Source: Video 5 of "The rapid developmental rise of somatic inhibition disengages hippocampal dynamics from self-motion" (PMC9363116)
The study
The authors use two-photon calcium imaging in non-anaesthetised mouse pups, 5 to 12 days old, to follow activity in the CA1 region of the hippocampus and to relate it to the pups' spontaneous movements. Imaging is through a glass window implanted the same day, after removing the overlying cortex.

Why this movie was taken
It is the second of three examples from 12-day-old (P12) pups centred on the onset of a complex movement (a longer movement, defined as at least 2 s, mostly during wakefulness). Neurons express the calcium sensor GCaMP6s (grey, brighter when calcium rises) from a virus with the hSyn promoter, injected at birth; both pyramidal cells and interneurons can be labelled and are not marked apart here. Whether this pup is wild-type or Gad1-Cre is not stated. Single panel; the imaging field is about 400 × 400 µm (2 µm per pixel) in the CA1 pyramidal cell layer, acquired at about 9 Hz and played at 2× speed. An "M" in the upper-left corner indicates the movement. No clock or scale bar is visible in the frames supplied.

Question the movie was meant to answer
Does the fluorescence of the imaged CA1 cells change around the onset of the movement, and if so, how and in which cells?

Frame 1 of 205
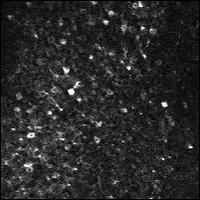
This is the CA1 pyramidal layer of a P12 pup, where densely packed pyramidal neurons share the field with sparser GABAergic interneurons. When a neuron fires, calcium enters through voltage-gated channels and GCaMP6s brightens, fading over roughly a second or more, so each cell's signal is a slow, smoothed trace of its spiking. In neonatal rats, entorhinal inputs excite CA1 around myoclonic movements, presumably through sensory feedback, and delayed development of hippocampal inhibition may be why such responses become sparser and more often inhibitory in adults (PMC10217913). At P12, between these stages, a movement could recruit neurons, silence them, or engage interneurons and pyramidal cells differently. The experiment tests this around one long, probably wakeful, movement.

No movement is marked yet, so this frame gives a pre-movement baseline. A scattered minority of cells is bright among many dim ones, with no sign of a field-wide burst. Some somata are rings, because the sensor is largely excluded from the nucleus. Others are filled, and one very bright soma lies beside a short, thick, bright process, probably its dendrite. These cells may be active, but strong expression, or nuclear filling in the filled ones, would look similar; only change over time can separate them. Shape alone cannot identify interneurons.

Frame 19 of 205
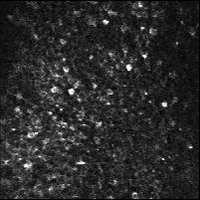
CA1 is showing asynchronous spontaneous activity, with individual neurons changing their calcium at different times and no shared burst. No movement is marked yet, so this still belongs to the baseline. A ring-shaped soma next to the brightest cell brightens early and stays raised. A soma farther toward the upper right brightens later and becomes strongly filled, and a few faint rings emerge near the end. Sustained rises like these fit short spike bursts summed by slow GCaMP6s, probably driven by ongoing synaptic input rather than movement feedback.

Other cells dim gradually, including the bright soma above the brightest cell and a ring in the dense lower-left group, as expected if earlier calcium is being cleared. A small focal shift could mimic some of these opposite changes, especially the loss of thin processes. The brightest soma stays bright while its adjoining process fades, which makes my earlier dendrite reading less secure; its steady signal could be high expression or continued firing.

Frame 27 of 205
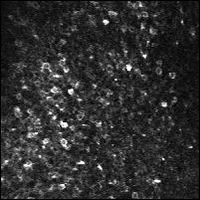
CA1 is now recruiting a scattered group of neurons close together in time, a more coordinated activation than the earlier baseline. The whole field brightens by nearly a tenth, in every part, though most somata stay dim. A ring-shaped soma in the left part of the field and another toward the right edge begin to brighten first. Two somata in the dense group below the brightest cell then rise sharply, one after a faint start, and further rings emerge on both sides. Their clear rims fit calcium entering the cytoplasm during new spike bursts, with the sensor still excluded from the nucleus; the broad background rise fits activity in the surrounding dendrites and axons.

The spread of these cells suggests partly shared excitatory input reaching a sparse subset, probably from CA3 or entorhinal cortex. No movement is marked yet, so feedback from the movement is not shown to be the cause. The brightest soma, by contrast, has begun to lose brightness, as if its firing is slowing. Slight tissue displacement may contribute to some late changes; it explains the earlier, staggered rises less well.

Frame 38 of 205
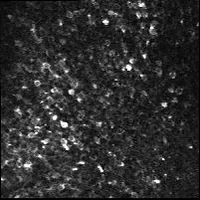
CA1 activity is spreading to further sparse sets of neurons, without building into a field-wide burst. The two somata below the original brightest cell that had just been recruited stay bright: the upper one is still gaining calcium and its soma has filled, while the lower one levels off and its rim becomes less crisp. A small soma beside the upper one rises steadily and then stays filled. A ring near the lower-left edge follows, and late in the interval other rings emerge in the left part of the field and toward the right edge. Elsewhere calcium is being cleared: the original brightest cell and the soma just above it go on dimming, as expected when spiking slows or stops.

This staggered turnover weakens my idea of one shared input: cells probably receive overlapping but differently timed excitation, and inhibition may help keep the active set small. No movement is marked yet, so this remains baseline activity. A beaded process appears in the upper left as some outlines shift, so a small focal change may contribute there, but it would not easily explain the small soma's progressive, sustained rise.

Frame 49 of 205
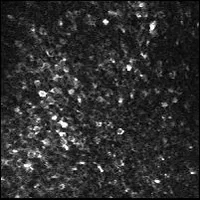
CA1 is recruiting another sparse set of neurons while members of the previous set fade, so the staggered turnover continues. One soma in the left part of the field is barely distinguishable at first, then abruptly becomes a bright ring within about a third of a second and grows fuller. A ring well to the right of the dense group rises from nothing over nearly the same period, a soma just below the brightest cell of the dense group also brightens steeply, and a large soma in the upper right becomes one of the brightest cells. The steep onset followed by sustained signal fits a spike burst, with calcium entering faster than the cell and GCaMP6s can shed it.

Meanwhile, the original brightest soma, steady at the start of the record, keeps losing calcium and is no longer the brightest, and a ring toward the right edge dims. Its slow fall shows that its early brightness was at least partly activity rather than expression alone. The near-simultaneous onsets in separated cells suggest brief shared excitation, but it engages few neurons. No movement is marked yet, so this is still baseline. Slight displacement may affect smaller changes, but hardly the left cell's large rise.

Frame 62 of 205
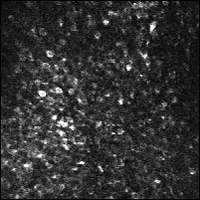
CA1 neurons keep taking turns, and activity stays sparse. A soma in the upper left, only a partial outline before, brightens early into a complete ring and stays raised. In the dense group, a small soma just below and right of its brightest cell emerges midway and persists. Near the end, a faintly visible neighbour of the strongly active left cell brightens steeply, and a separate ring appears in the upper field. These unequal onset times fit separate spike bursts, probably triggered when locally varying excitation escapes inhibition, better than one volley reaching all the cells.

The left cell recruited earlier remains bright, through further spikes or slow calcium and GCaMP6s decay, while the ring to the right of the dense group fades late, as expected once firing stops. The soma that was brightest at the start has now lost more than half its brightness. The left cell's neighbour may share its input, but adjacency does not show that one drives the other. The dense group's brightest cell looks fragmented at the end, so slight displacement could affect the latest changes. No movement is marked, so this is still baseline.

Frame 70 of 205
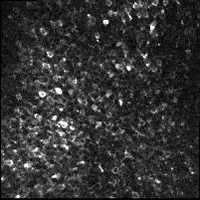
CA1 is shifting from staggered turnover towards a broader, though still weak, recruitment. The layer's overall fluorescence has climbed by nearly a tenth above its recent level, in every part of the field, and is levelling off at its highest so far. The late-recruited neighbour of the strongly active left cell keeps rising until its ring fills, consistent with continued spiking. A ring near the left edge, low in the field, brightens early and persists; a soma at the left of the dense group emerges later and strengthens, as does one beside the filled soma right of centre. At the end, fainter rings appear together in many places, including the upper left and centre.

The late spread fits a shared excitatory volley, probably from CA3 or entorhinal cortex, bringing many neurons and their processes to modest firing. Thin processes also appear near the top and the image edge shifts, so tissue displacement may be bringing some somata into focus; it would not easily brighten every part of the layer at once. No movement is marked, so a link to movement onset remains unproven.

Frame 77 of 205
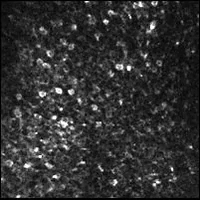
CA1 is recruiting neurons faster than at any earlier point, with many starting within about half a second while overall fluorescence stays close to its peak. The soma beside the filled cell right of centre keeps rising until its rim is bright and complete. Next to the strongly active left pair, the soma that was brightest at the start of the record and had since faded to about a third brightens again, adding a third active neighbour; such a fall and return is far more like renewed spiking than strong expression. From midway, several barely visible cells in the upper left emerge as rings and persist, as do one near the left edge and one low in the field; another ring appears late, well to the right. Their clustered onsets fit partly shared excitation, probably from CA3 or entorhinal cortex, converging on cells close to threshold.

Others fade, including a soma above the newly reactivated neighbour and a faint ring pair below it. Some of the weak rings seen at the previous frame did not last, so displacement probably contributed to them, and may still affect the fainter newcomers; the overall brightness has persisted. No movement is marked yet.

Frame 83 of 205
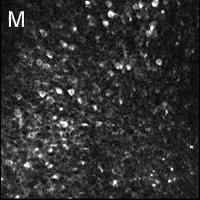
The movement has just begun, and CA1 answers its first fraction of a second with no field-wide burst; overall fluorescence has started to slip instead, by about a twentieth. Against that, a few neurons go on gaining calcium: the ring to the right of the filled cell right of centre brightens step by step, a soma near the top fills as the mark appears, a new ring emerges just below the active left trio, and the trio's third member strengthens. One ring of the upper-left pair dims slightly, and the soma beside the filled cell loses its complete rim.

Some of these rises began before the mark, so movement feedback cannot have started them all; shared premovement drive or chance could contribute. If inhibition is increasing, GCaMP6s would reveal it late, because residual calcium keeps somata bright after spiking stops. The image edge shifts during onset, so brain motion may explain altered outlines, new small spots in the lower field and part of the first dimming, but less easily the right-hand ring's steady rise.

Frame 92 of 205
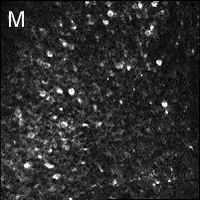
CA1 is now losing activity across the layer, while adding very few new neurons: overall fluorescence falls by about 7% in half a second, in every part of the field. The clearest gain lies well below the bright right-hand ring, where a soma dim at onset jumps in brightness and fills, then stays high. This cell was bright at the start of the record and had faded during the baseline, so it is being reactivated rather than recruited anew. Its rise begins after the movement mark, so movement-related input could be driving it, but a single cell could equally be continuing the spontaneous turnover. The right-hand cell and the rightmost member of the left trio also gain and fill.

Elsewhere, rings in the upper left lose definition, the trio's leftmost member weakens, and the soma beside the filled cell right of centre dims. Their gradual fall fits calcium clearance after spiking stops. With few replacements, stronger perisomatic inhibition or weaker excitation becomes plausible, but neither is shown. Brain motion distorts outlines here and may exaggerate the fading of faint rings, but a general loss of focus or light would not spare the cells that rise.

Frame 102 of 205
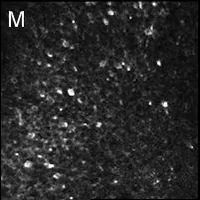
CA1 goes on losing activity as the movement continues, and new recruitment stays rare. Overall fluorescence falls by a further tenth and is now about a fifth below its level just before the movement. The leftmost member of the left trio weakens, its middle member begins to, and rings near the left edge and in the dense lower-left group lose definition. This stepwise decay fits spiking that has stopped or slowed across many cells, with residual calcium being pumped out, rather than an abrupt silencing.

The exceptions matter: the trio's rightmost cell and the neuron reactivated after onset stay high, while a soma in the lower middle, to the right of the dense group, becomes a compact bright profile. Any suppression is therefore selective or incomplete. The continuing fall makes reduced excitation or stronger perisomatic inhibition more plausible, but calcium cannot separate them, and the persistent cells cannot be called interneurons. Several bright cells on the right, including the one that rose around onset and the filled cell right of centre, dip together at the end, which looks like brief brain motion as much as lost calcium.

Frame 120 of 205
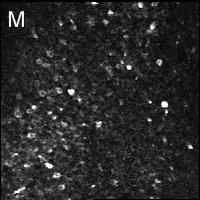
CA1's overall loss of activity levels off while the movement continues: fluorescence no longer falls but stays at its reduced level, so there is no recovery. A few cells brighten within this quieter layer. Below the left trio, a barely outlined soma brightens early and stays high; the neuron reactivated after onset strengthens further, the filled cell right of centre regains its earlier brightness, and so does a soma in the upper right. Spike bursts are possible, driven by movement-related excitation or ongoing turnover, and any inhibition is then incomplete or spares these cells, which could be pyramidal cells or interneurons.

However, many of these gains begin together midway, just as a large bright soma in the dense lower-left group shrinks and dims and outlines change across the field. That mixture points to the tissue moving slightly in depth, so this reshuffle says less about firing than the preceding loss. Several upper-left somata show ring outlines again, but they regain no brightness, so their earlier decline is not explained by focus alone. The elongated process appearing last near the lower-left edge may have entered focus or begun to fire.

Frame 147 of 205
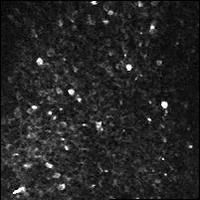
With the movement mark gone early in this interval, CA1 neither rebounds as a population nor falls silent; it continues with a small active set while overall fluorescence drifts lower still. One upper-left neuron, a weak ring before, gains calcium over several successive steps until its soma fills, then holds that level. Its neighbouring ring fades meanwhile, so this is a cell-specific spike burst, hard to explain by focus. Its rise straddles the end of the mark, so delayed movement-related input or spontaneous excitation could drive it.

The filled cell right of centre strengthens, and a small soma in the lower-left group gains and stays raised. The left trio's rightmost cell and the post-onset cell remain high. A ring in the upper right and the trio's other two members dim, as expected when calcium is cleared. The absence of a rebound fits lingering inhibition or weak excitation, which GCaMP6s cannot separate. The lower-left elongated profile brightens further and persists, so a passing focal shift looks less likely; it may be an active soma with its dendrite.

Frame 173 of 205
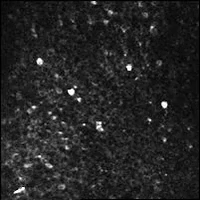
After the movement, CA1 reaches its quietest state in this record, with no population rebound: overall fluorescence is now nearly 30% below its level just before the movement, in every part of the field. The upper-left neuron, the filled cell right of centre, the left trio's rightmost cell and the post-onset cell hold high calcium with little decline. Because these widely separated cells stay bright, the dimming is not simply lost light or focus. After a single burst GCaMP6s should have begun to fade, so repeated spiking or high resting fluorescence is more likely in them, and a layer-wide silencing is ruled out only if they are truly firing.

New recruitment is very weak: a soma just above the trio brightens early, then partly subsides, and a small profile beside the trio's rightmost cell appears and stays, where a process lay at the start of the record. Meanwhile a ring in the lower-left group dims gradually, and the small somata below it lose brightness too, as expected when calcium is cleared without fresh bursts. Few replacements fit lingering inhibition or weak excitation, though ordinary turnover could also pass through such a lull. The lower-left elongated profile persists, further weakening a purely transient focal explanation.

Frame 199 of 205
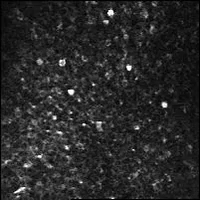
CA1 is regaining activity after the lull: overall fluorescence climbs by about a tenth, in every part of the field, while a cell that fired around the end of the movement loses its calcium. The upper-left neuron dims in steps from a filled soma to a weak ring, as expected when spiking stops or slows and calcium is cleared. This favours real activity over high resting fluorescence in that cell. The filled cell right of centre, the left trio's rightmost cell and the post-onset cell stay high.

Near the top, a moderately bright soma rises to a filled profile late on. A small soma in the lower right goes from background to bright, and a neuron to the right of the fading upper-left cell goes from barely visible to a crisp ring at the very end; both fit new spike bursts. Returning excitation or relief from inhibition could explain this renewed, still sparse activity, but so could chance. Fainter rings also spread through the left and centre as the image edge shifts, so displacement may account for some of those, but less easily for the strong recruits or for a rise shared by the whole field.

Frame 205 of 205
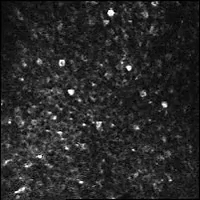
CA1 keeps recruiting single neurons as the record ends, so the renewed activity after the lull continues without becoming a population burst. Between the filled cell right of centre and the post-onset cell, a soma that was indistinguishable from background becomes a faint ring, then a progressively clearer one. This stepwise rise fits calcium entering during a new spike burst, since neighbouring strong cells hardly change outline. The crisp ring recruited just before stays bright, as does the filled soma near the top, which supports real activation over a passing focal shift. A small soma beside the latter dims slightly, probably as its calcium is cleared. Faint spots also appear along the left side, where slight displacement could explain them.

Across this one movement, CA1 activity rose beforehand, fell broadly during and after it with rare recruitment, then partly recovered: overall fluorescence is back at its level at the start of the record, but still a fifth below its pre-movement peak. That fits a transient, incomplete reduction in excitation or rise in inhibition, but decay from the preceding peak remains possible; many movements would need averaging to decide.

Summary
In CA1, neurons fire when excitation escapes local inhibition, and GCaMP6s reports each spike burst as a calcium rise that fades over a second or more. Most images are shown twice, so the 205 frames hold 110 distinct images; if each is one acquisition at about 9 Hz, the record lasts about 12 s. Before movement, small sets of cells took turns, and the whole layer brightened in two steps (frames 19–30 and 59–69), peaking near 4 s. The mark lasted from frame 79 to 123 (about 4.7 to 7.3 s, or 2.6 s). No population burst followed. The layer dimmed by about a fifth by frame 102 (6 s), levelled off, and reached its lowest level, nearly 30% below the pre-movement level, around frame 175 (10 s). A few cells rose or stayed bright throughout. By frame 205 the layer had returned to its starting level, not to its peak. A displacement around frames 107–113 made some cells appear or vanish.

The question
Yes for this movement: CA1 fluorescence falls around onset, in every part of the field, incompletely and differently in different cells. About 70% of the cells active just before onset lost over a third of their signal across it, against about half over earlier spans of equal length, and newly active cells dropped from roughly 20–30 per span to about six. The trio's leftmost cell and upper-left rings fell; the trio's rightmost cell and the post-onset cell rose. Stable bright cells make lost light or focus an unlikely sole cause. The fall starts from a pre-movement peak that was already levelling off, so decay of that peak, weaker excitation and stronger inhibition all remain possible. Of the other P12 examples, one also dims from onset and the other brightens briefly before dimming; two P5 twitch examples brighten strongly instead. Pyramidal cells and interneurons are not distinguished, so which class changes stays unanswered.

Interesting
1. Recruitment was fastest just before the mark (frames 70–77), and a soma near the top filled as it appeared. This could reflect arousal or motor-related input preceding movement. Confidence is moderate in the rise and low in the link, because an earlier baseline rise had no marked movement. Averaging many onsets against shuffled times, with electromyography, would test it.

2. Two somata bright in frame 1, the original brightest cell (later the trio's rightmost) and the post-onset cell, faded to about a third by frame 70, brightened again around onset, and stayed high to the end while the layer dimmed. They could be movement-activated interneurons or pyramidal cells escaping suppression. Confidence in the fall and return is high, in the cause low. Repeated movements with interneuron labelling would test this.

3. The filled cell right of centre rises by frame 19 and stays bright afterwards, with a brief dip near frame 102 shared by its neighbours. It could be a tonically active neuron, a strong expresser or an unhealthy cell. Confidence in persistence is high, in identity low. Targeted electrical recording would test this.

